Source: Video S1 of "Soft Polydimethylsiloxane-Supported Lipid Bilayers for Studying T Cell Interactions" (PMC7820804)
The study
The authors make lipid bilayers on silicone (PDMS) gels of different stiffness, as well as on glass, to serve as model cell surfaces for imaging T cell contacts and early signalling.

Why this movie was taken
It is part of the physical characterisation of the bilayers, before any T cells are added; no cells are filmed. The bilayers are POPC lipid, and for lipid diffusion experiments contain 0.01% of a fluorescent lipid (Oregon Green-DHPE), imaged for single-molecule tracking and shown in greyscale. Large left panel: bilayer on soft 4 kPa PDMS, scale bar 5 µm, with a printed clock from 0 to 5970 ms (about 30 ms per frame over 200 frames). Right column, small magnified fields: glass (top), stiffer 1 MPa PDMS (middle), 4 kPa PDMS (bottom), scale bar 1 µm. The clock in the bottom right panel runs from 0 to 1194 ms (about 6 ms per frame), so it differs from the left one. The paper gives room temperature for its lipid tracking measurements.

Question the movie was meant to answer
How do individual labelled lipids behave over time in bilayers on soft PDMS, stiffer PDMS and glass?

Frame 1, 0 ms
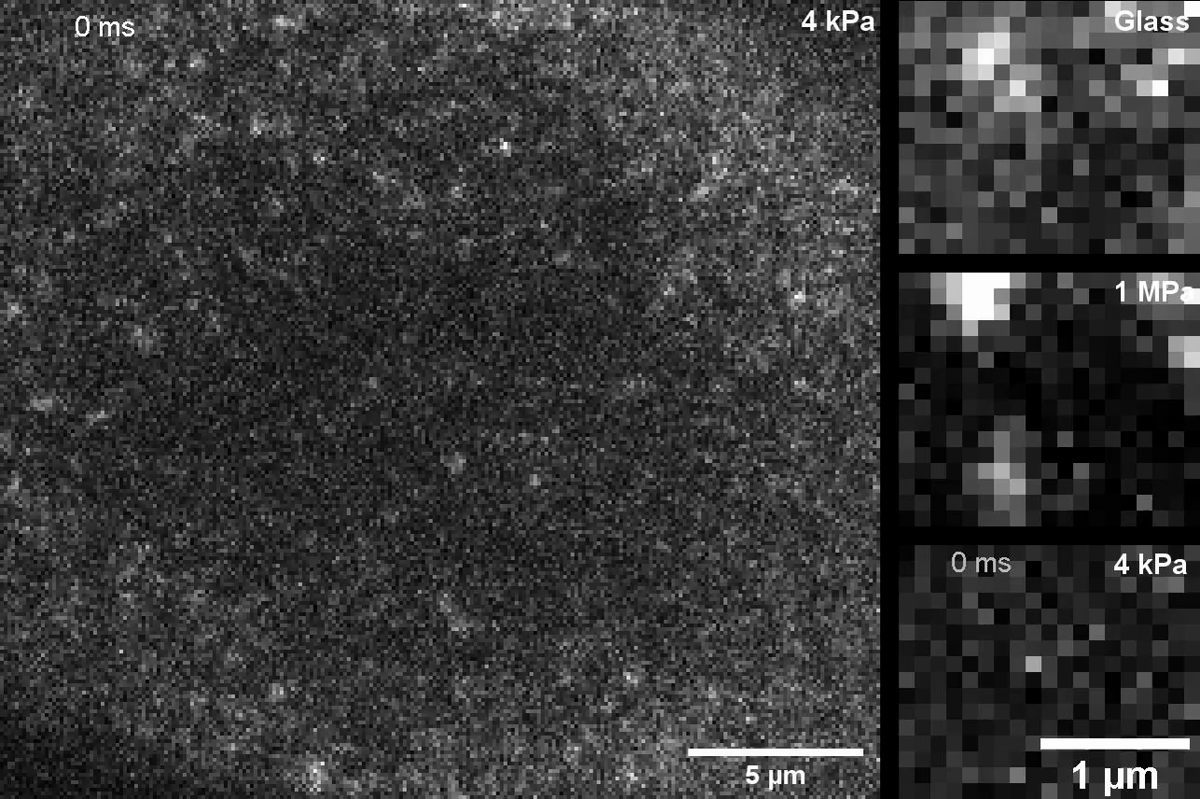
The system is a synthetic membrane with no cells: a POPC bilayer, two lipid molecules thick, resting on silicone gel or glass. POPC melts below 0 °C, so at room temperature its lipids should be fluid and swap places with their neighbours in a two-dimensional random walk. Oregon Green-DHPE, a lipid tagged on its headgroup, reports that walk. In other supported bilayers, lipids diffuse at about 1-3 µm²/s, or roughly 0.3-0.6 µm per 30 ms frame, slowed by friction with the support and trapped at defects. The experiment asks whether a soft support leaves lipids as mobile as glass does, since T cell ligands in such a bilayer must be free to gather at contacts.

At time zero, labelled lipids on 4 kPa PDMS appear as faint, scattered spots over a diffuse haze. At 0.01%, I would expect over a hundred labels per square micrometre in each leaflet, so resolvable spots suggest that most dye is already bleached or dark; the dimmer centre could reflect this, or uneven illumination. In the small fields, glass holds a few spots, and 1 MPa holds a very bright one, possibly several dyes together, while 4 kPa shows little above noise. Mobility cannot be judged from one frame.

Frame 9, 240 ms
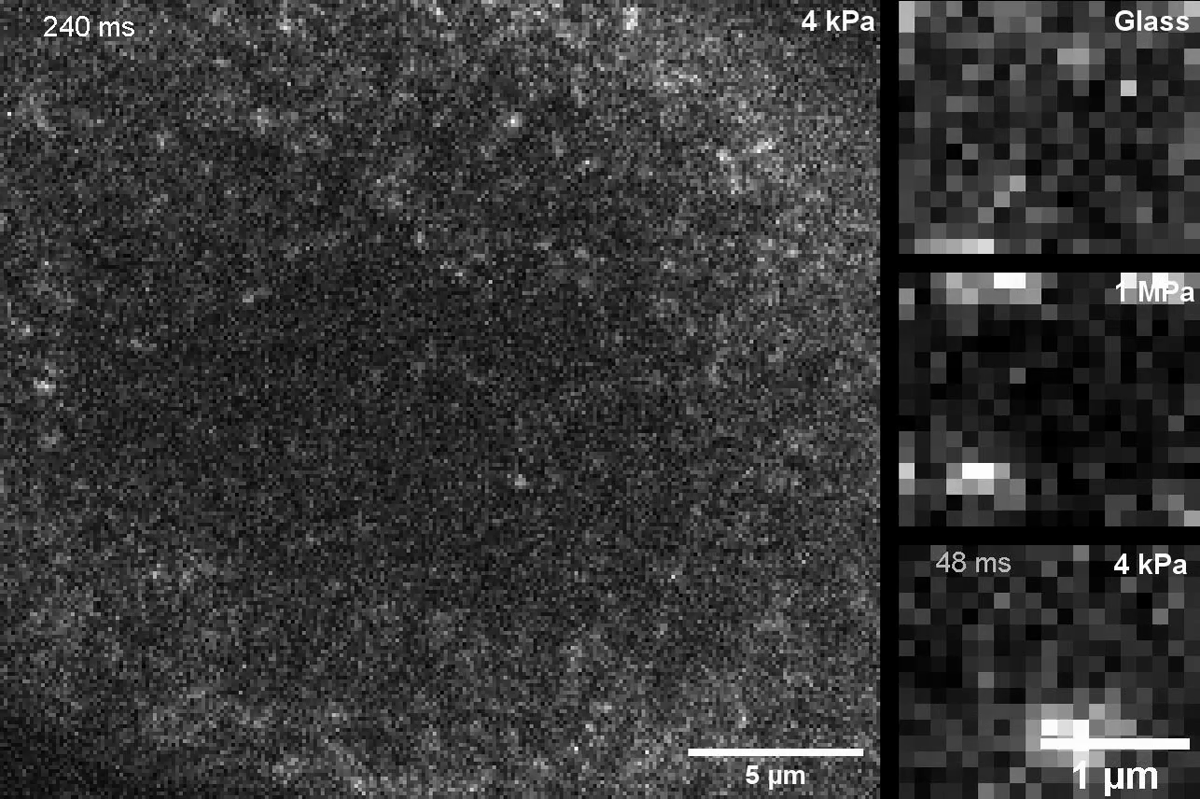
The bilayers behave as fluids on all three supports: labelled lipids change position between exposures rather than staying fixed to the surface. On 1 MPa PDMS, the lower labelled lipid (or small cluster) remains visible for 48 ms, wandering a few hundred nanometres. Its signal stretches, then becomes compact again, as expected if it travels during an exposure, though two lipids crossing would look similar. On the small 4 kPa field, signal appears at the lower edge at 42 ms and lies inside by 48 ms. That is probably a lipid diffusing in, although dark dye recovering is possible. On glass, a lipid near the upper left walks inward, covering about 0.4 µm between 6 and 24 ms and then turning back toward the upper edge by 42-48 ms, close to the 0.3 µm typical for 18 ms at 1 µm²/s.

Across the wide 4 kPa membrane, most spots no longer match after 240 ms, through diffusion, blinking or bleaching. A few stay within about 1 µm, including one near the centre that shifts only about 0.4 µm. They may be briefly slowed at defects, or simply random walkers that travelled little. These few steps cannot rank the supports, especially as the two clocks differ.

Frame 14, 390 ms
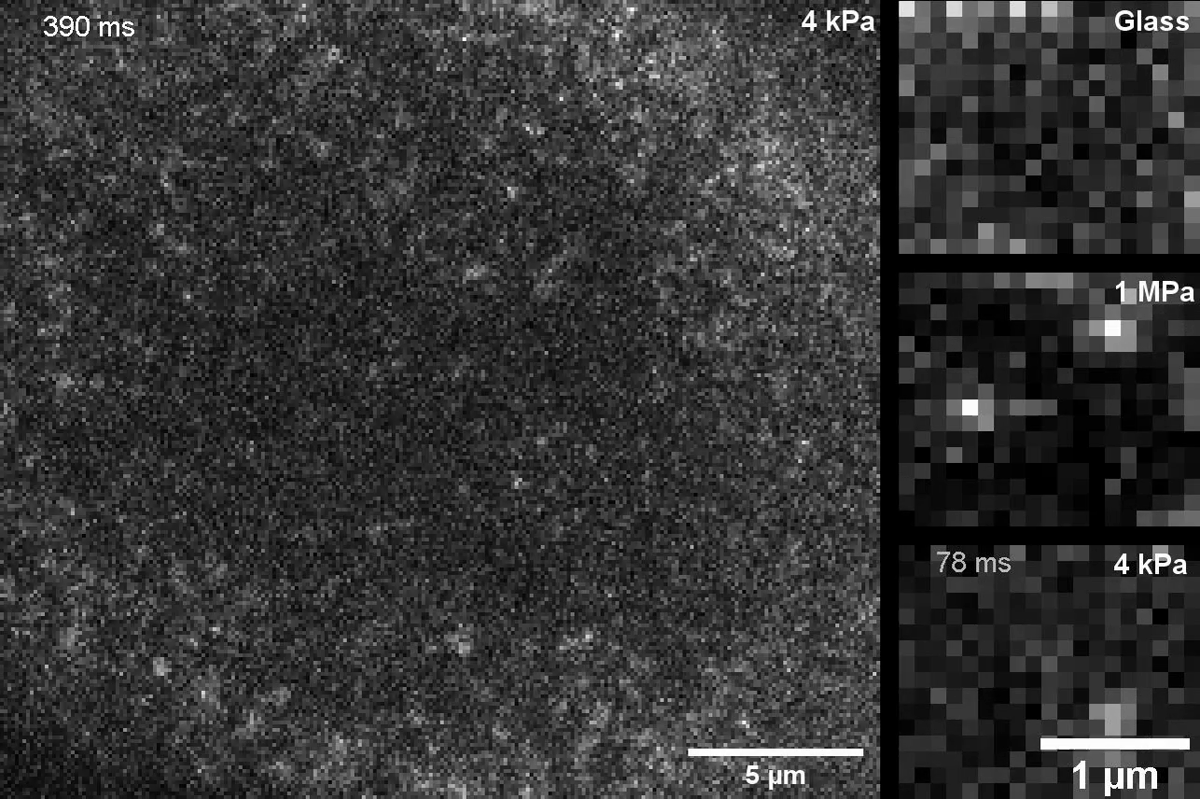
The bilayer now shows two kinds of behaviour: lipids that wander and others that barely move. On 1 MPa PDMS, the labelled lipid tracked earlier goes on walking, covering about 0.4 µm in 30 ms in uneven steps, some of roughly 0.05 µm and others near 0.2 µm. That fits free diffusion of order 1 µm²/s, though one track is only a rough guide. A second lipid seems to enter from the edge and then lingers for three exposures, within what chance allows.

On wide 4 kPa, the spot near the centre stays within about 0.2 µm over 150 ms, where a lipid diffusing at 1 µm²/s would typically go 0.8 µm. This favours the earlier suggestion of slowing at a defect, or dye stuck to the gel, over a chance short walk. Another spot above it also barely moves from 300 to 390 ms. Slow molecules are easier to see here, because fast ones smear into the haze.

The small 4 kPa lipid stays in view from 48 to 78 ms, though the scale bar partly covers it. It wanders back and forth in steps mostly of 0.2-0.25 µm per 6 ms, somewhat longer than the 0.15 µm typical at 1 µm²/s. Glass offers no clear track.

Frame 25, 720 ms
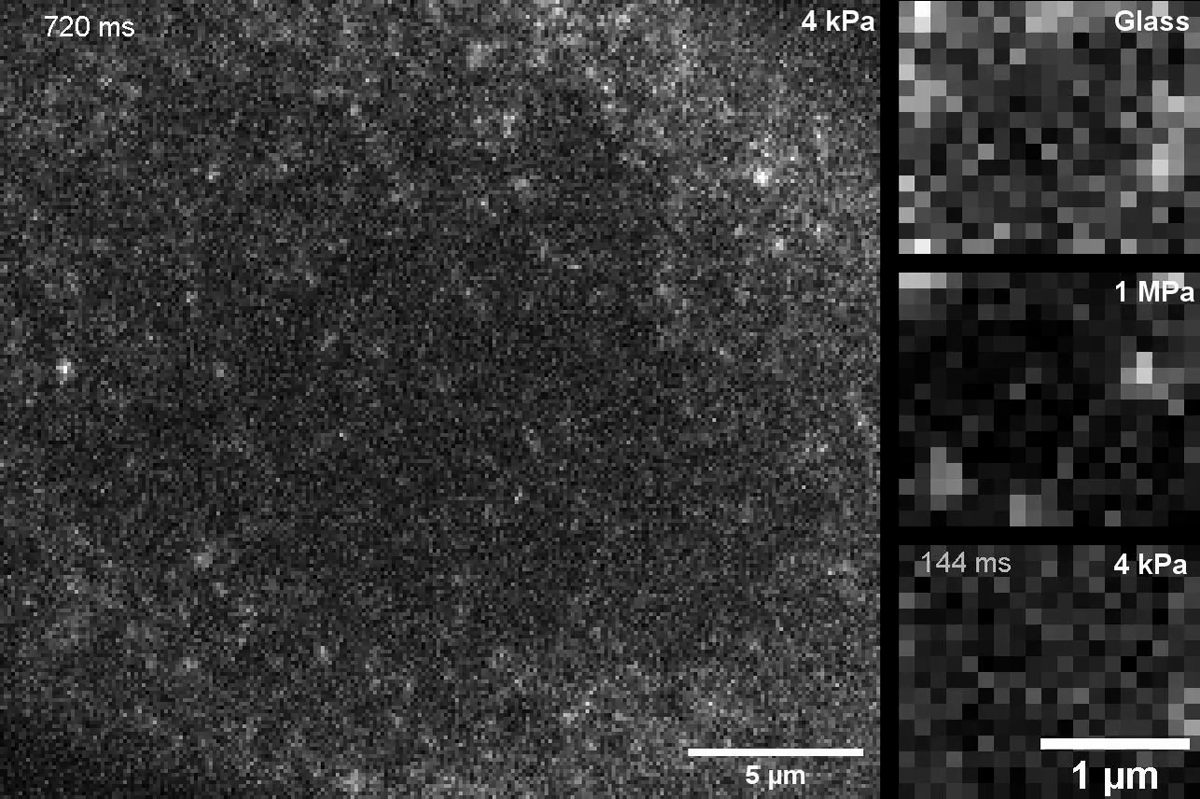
The bilayer's two behaviours hold up, and on 1 MPa PDMS one labelled lipid ends its track abruptly. The left-hand lipid, probably the one followed earlier, drifts about 0.2 µm, is still bright at 102 ms and is absent at 108 ms. At 1 µm²/s it would typically move only 0.15 µm in 6 ms, too little to reach the field edge, so its dye probably bleached or blinked off. One-step loss favours a single dye over the small cluster I allowed for. Its upper-right neighbour stays visible from 78 to 144 ms, spreading and compacting but ending only about 0.3 µm away, which is compatible with ordinary diffusion.

On wide 4 kPa, the near-central spot remains within about 0.3 µm over 330 ms, where free diffusion at that rate would give about 1.1 µm. This strengthens the case for trapping or adhered dye. The small 4 kPa signal is gone by 90 ms, through exit or dye loss. Glass shows only brief signals near its edges.

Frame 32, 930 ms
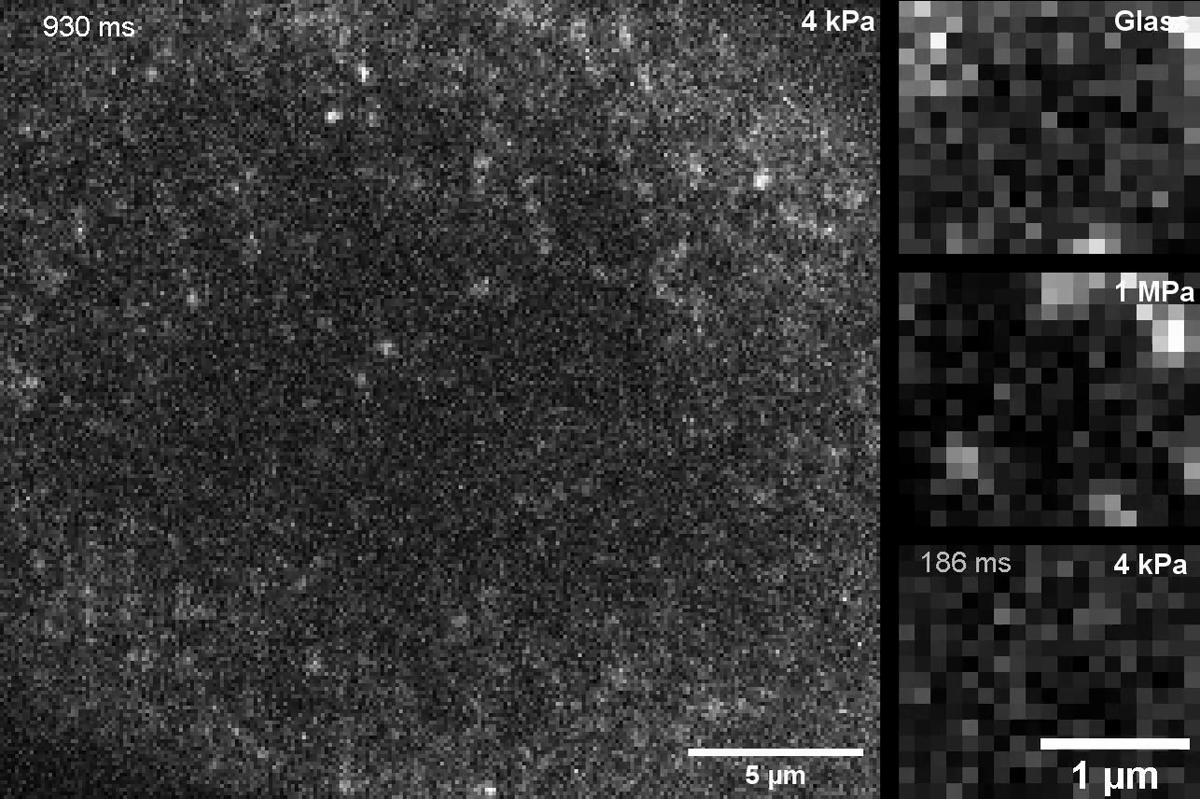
Two-dimensional mixing continues on 1 MPa PDMS, where labelled lipids wander in, out and back without drifting together. The upper-right lipid ends about 0.3 µm away after 42 ms, close to the 0.4 µm typical for 1 µm²/s. The lower-left one reaches the field edge by 156 ms and lies inside again by 168 ms, unless a second lipid replaced it. The bright signal at the upper-left edge disappears between 180 and 186 ms, near enough to the boundary that exit is as likely as bleaching.

On glass, a spot near the right side stays within about 0.15 µm from 150 to 180 ms, then vanishes. It may be briefly slowed, but noise limits this reading.

On wide 4 kPa, the slow label near the centre dims at times but is still there at 930 ms, within about 0.3 µm of its 720 ms position, where free diffusion at 1 µm²/s would typically give 0.9 µm. Its persistence since the start makes a run of chance short walks very unlikely. Another, toward the upper right, recurs within about 0.1 µm over 210 ms, suggesting a second hindered label. The small 4 kPa field remains uninformative.

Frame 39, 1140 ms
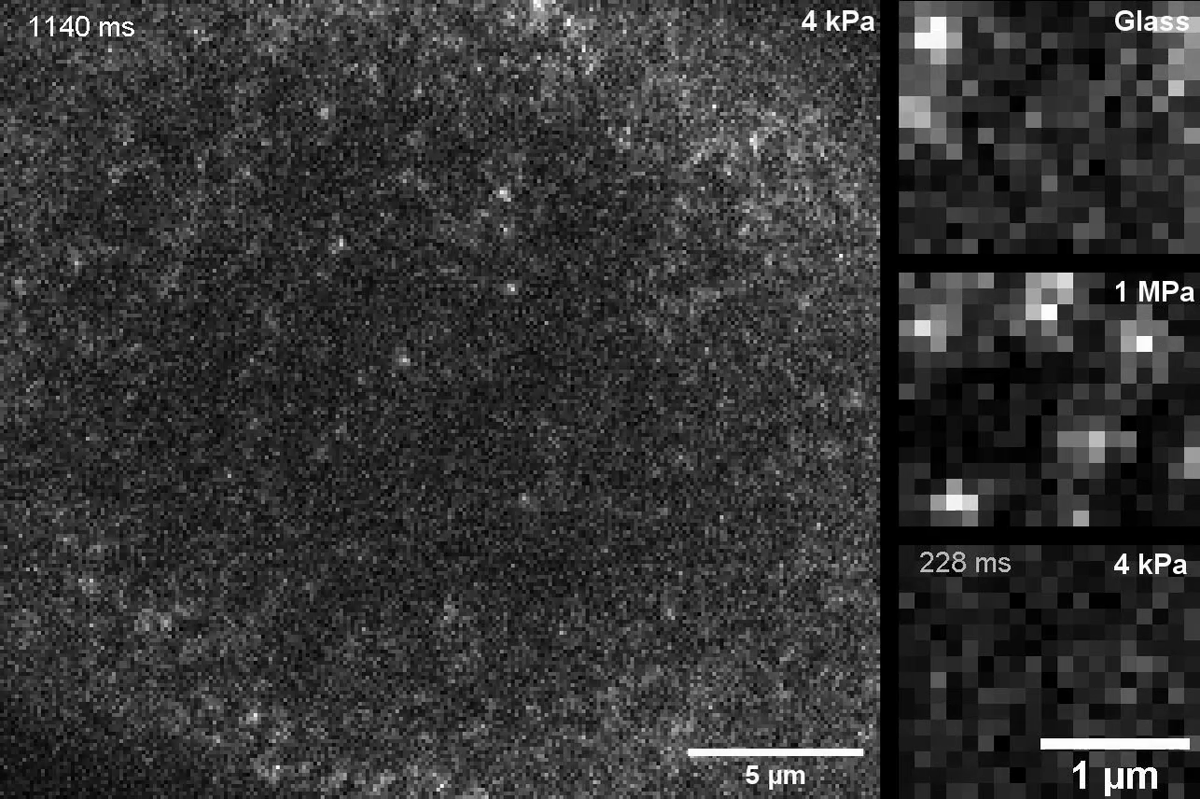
Lipids move visibly on glass and on 1 MPa PDMS in the same interval. One labelled lipid on glass leaves the lower edge and travels about 0.4 µm in 12 ms, roughly twice the typical distance at 1 µm²/s but within chance, then is lost by 216 ms. On 1 MPa, the lower-right lipid stays traceable for 42 ms, moving about 0.4 µm inward, as expected at that rate. Its left neighbour moves about 0.35 µm, then lingers until 216 ms. The spot 0.45 µm away at 222 ms is probably a different lipid, since that jump is too long for 6 ms. Five or so labels now share this field as others enter from its margins.

On wide 4 kPa, the slow label near the centre is still present, now just below it, and stays within about 0.3 µm from 960 to 1140 ms, when free diffusion would typically give 0.8 µm. It is the same label followed since 0 ms rather than a new one, which favours a lasting hindrance. The upper-right slow spot is lost after 990 ms, probably by bleaching or release. In the small 4 kPa field, a label at 204-216 ms shifts about 0.3 µm per exposure and ends broad and dim, as a fast lipid blurred by its own motion would be.

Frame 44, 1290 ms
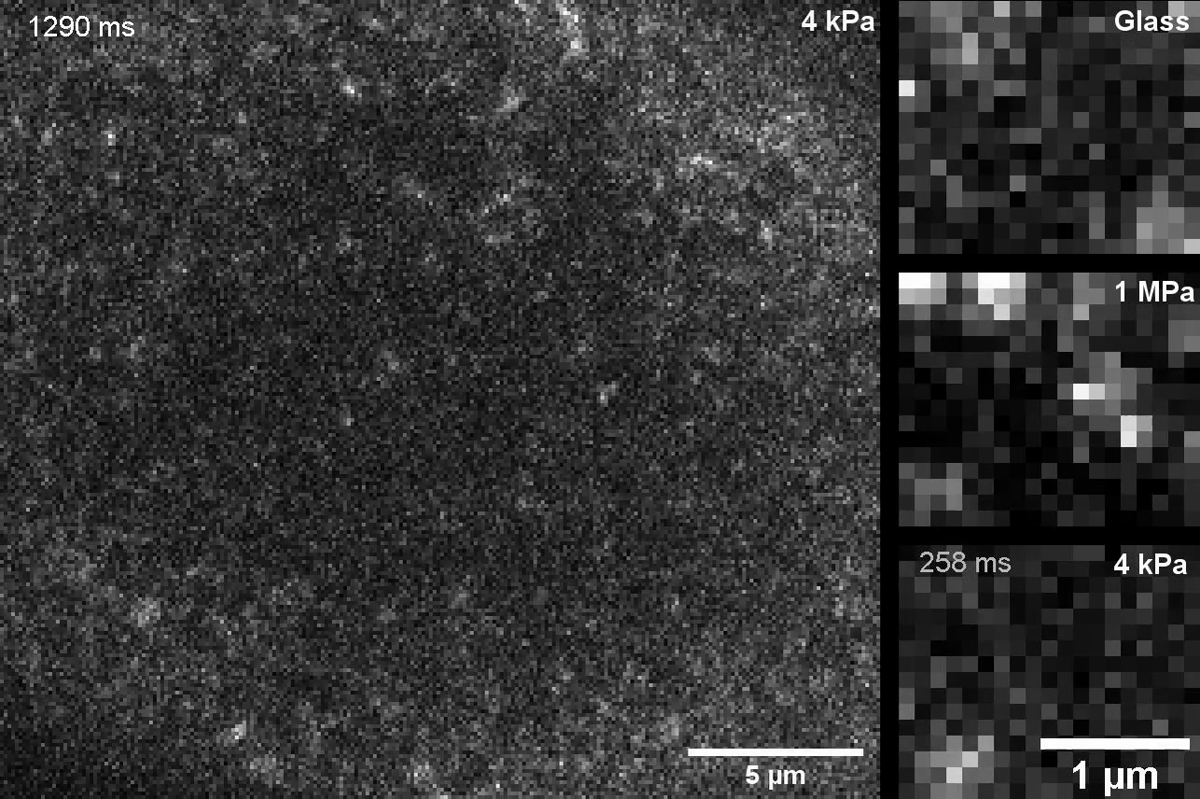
The soft 4 kPa bilayer again shows fast lipid motion. In the small field, a labelled lipid appears at the lower edge at 246 ms, lies inside by 252 ms and remains at 258 ms. Its first step is roughly 0.3 µm, about twice the typical 6 ms distance at 1 µm²/s, and the second about 0.15 µm. Three exposures cannot rank this support or exclude a second label.

On 1 MPa PDMS, two lipids on the right move from about 0.75 to 0.4 µm apart yet remain distinct. Chance encounter explains this without attraction. The upper lipid moves about 0.4 µm sideways. On glass, a lower-right signal drifts about 0.2 µm over 18 ms, compatible with free diffusion.

On wide 4 kPa, the slow label below the centre persists. A lower-left spot stays within about 0.3 µm for 150 ms, and patchy signal persists near the top edge. Both may mark defects or adhered dye. Another spot below them shifts about 0.5 µm in 90 ms, as a free lipid could.

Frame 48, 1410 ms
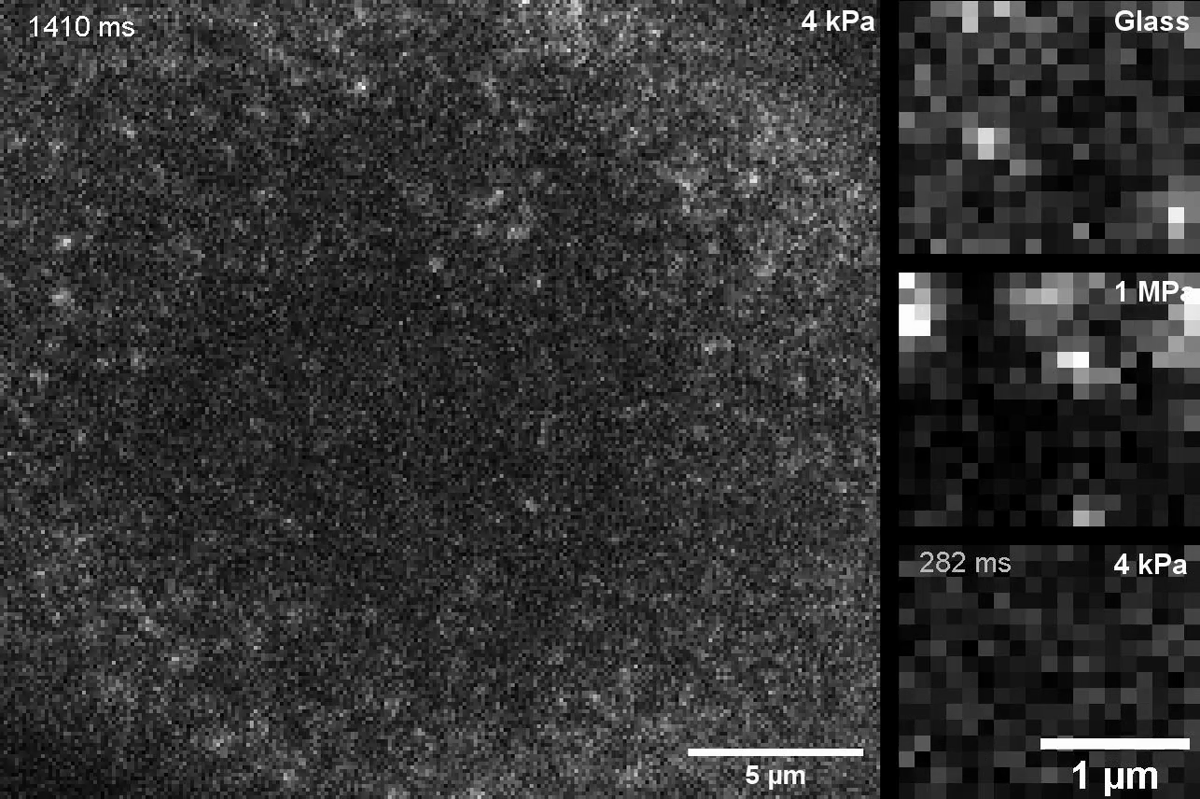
The bilayer goes on mixing as a fluid on 1 MPa PDMS, where neighbouring lipids move independently. The upper lipid of the close pair turns back, ending about 0.2 µm away after 24 ms. Another, probably from the upper edge, wanders about 0.25 µm. Their signals join in a streak at 270 ms and are separate by 276 ms, as expected if they pass without binding. The pair's lower lipid stays within about 0.1 µm, dims at 276 ms and is gone by 282 ms, probably bleached or blinking since it lies well inside the field. On glass, a lower-right lipid stays within about 0.2 µm, slightly below the 0.3 µm typical for 1 µm²/s.

The small 4 kPa lipid brightens at 264 ms and vanishes by 270 ms, close enough to the edge to have left.

On wide 4 kPa, the slow label below the centre is bright at 1320-1350 ms and dims at 1380-1410 ms without disappearing, within about 0.2 µm throughout. The dimming fits noise or fluctuating emission from one persistent label. The patch at the top edge fades by 1410 ms.

